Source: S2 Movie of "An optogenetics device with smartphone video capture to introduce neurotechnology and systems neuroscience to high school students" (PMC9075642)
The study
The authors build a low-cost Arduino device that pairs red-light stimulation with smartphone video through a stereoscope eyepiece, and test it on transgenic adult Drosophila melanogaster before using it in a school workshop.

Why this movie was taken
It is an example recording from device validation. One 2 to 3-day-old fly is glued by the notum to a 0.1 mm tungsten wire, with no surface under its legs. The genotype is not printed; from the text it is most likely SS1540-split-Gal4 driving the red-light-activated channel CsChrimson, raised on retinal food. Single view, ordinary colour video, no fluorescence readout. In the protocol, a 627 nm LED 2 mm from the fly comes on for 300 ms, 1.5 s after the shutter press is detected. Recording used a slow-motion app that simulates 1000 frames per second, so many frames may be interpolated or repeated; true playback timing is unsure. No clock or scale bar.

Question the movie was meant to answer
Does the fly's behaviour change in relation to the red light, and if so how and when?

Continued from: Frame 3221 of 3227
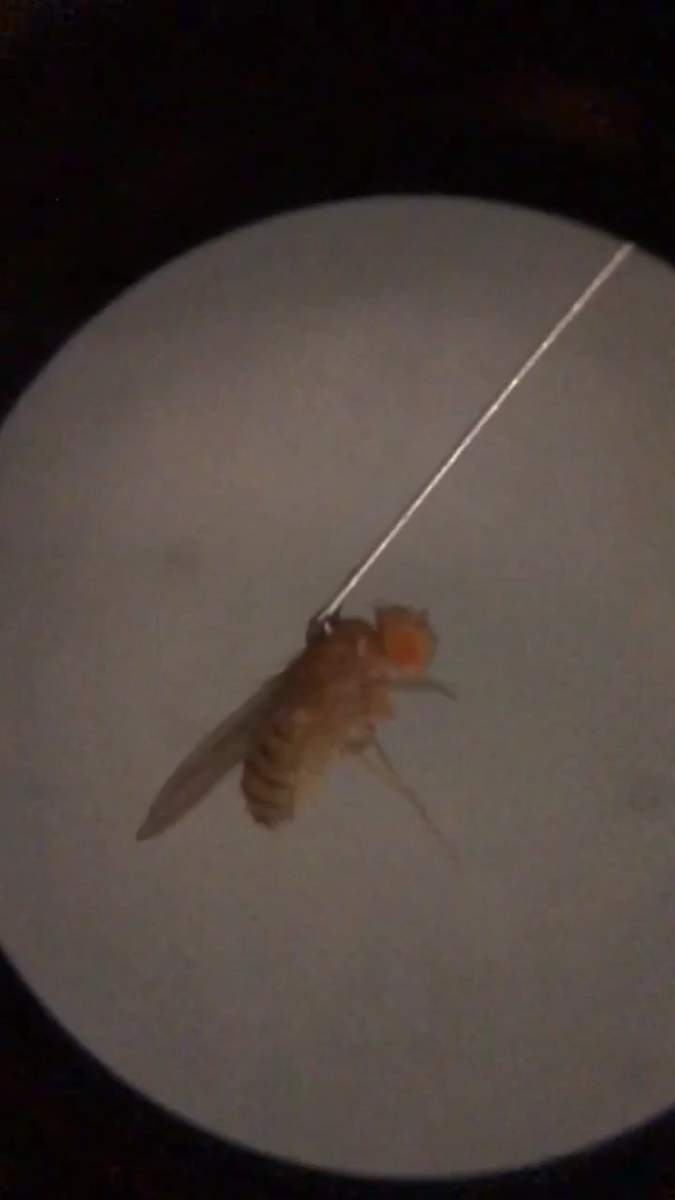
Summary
A tethered fly's leg and wing muscles are driven by motor circuits in the ventral nerve cord, which descending neurons can recruit. If the presumed genotype is right, red light opens CsChrimson in DNp09, the descending neuron targeted by line SS01540 (PMC6019073). In free flies its activation brings running, then freezing (PMC6135764). Times assume roughly 1 ms per frame. Before the light (frames 1 to about 709), the fly moved its legs in bouts, swung its wings off the abdomen once (about 73 to 85) and lowered them once (about 691 to 709), without flying. Red light lasted from about frame 715 to 1015. Posture changed only slowly for about 65 ms, then a leg straightened, the wings swung off the abdomen at about 80 to 90 ms, and several legs moved, some repeatedly (to about 907). The burst subsided into small adjustments while the light was still on (939 to 1009). After switch-off the fly was nearly still until about frame 1600. Leg activity then returned, and the wings were lowered and released repeatedly (lowered at about 2227, 2473 and 3079; released at about 2350, 2968 and 3120). No flight was seen.

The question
The movie answers partly. Behaviour did change during the light: after a delay of about 70 to 85 ms, the fly moved its wings off the abdomen and several legs together, then settled with the light still on (939 to 1009). Switch-off brought no visible reaction (1023), and the fly stayed unusually still for nearly 600 ms. The response was a leg and wing-posture burst followed by a hold, not flight. That sequence resembles DNp09-driven running and freezing, but the cause is not settled. Legs and wings moved in similar ways before the light (43 to 708) and long after it (1603 to 3221), the wing swing may only be the end of a grooming bout begun before the light, and visual startle could look the same. One trial, saturated images, an unstated genotype and interpolated frames prevent a reliable latency or attribution to CsChrimson.

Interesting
1. The stillness after the pulse has no match in the baseline. From about frame 1120 to 1600 posture hardly changes, whereas before the light it changed visibly over any 60 frames. This could be freezing that outlasts DNp09 drive, startle freezing or chance rest. Confidence that the stillness is real is high, but low for its cause. Repeated trials, with no-retinal and blind flies, would test it.

2. Hind legs probably press the wings down. A leg passes over the dorsal wing edge just before the wings drop at about 691, 2227, 2473 and 3079, and wings later spring back as hind legs withdraw (about 79, 2353 and 2968). The raised posture may be the hinge's passive rest or muscle tone. Confidence is moderate. A second camera view, hinge-muscle recording and removing the hind legs would separate these.

3. The wing swing during the light looks like the spontaneous releases. Light may have interrupted grooming, or the bout may have ended by chance; other lowered periods lasted from about 40 to nearly 500 frames. Confidence is low with one pulse. Triggering the light at set times within grooming bouts would test it.

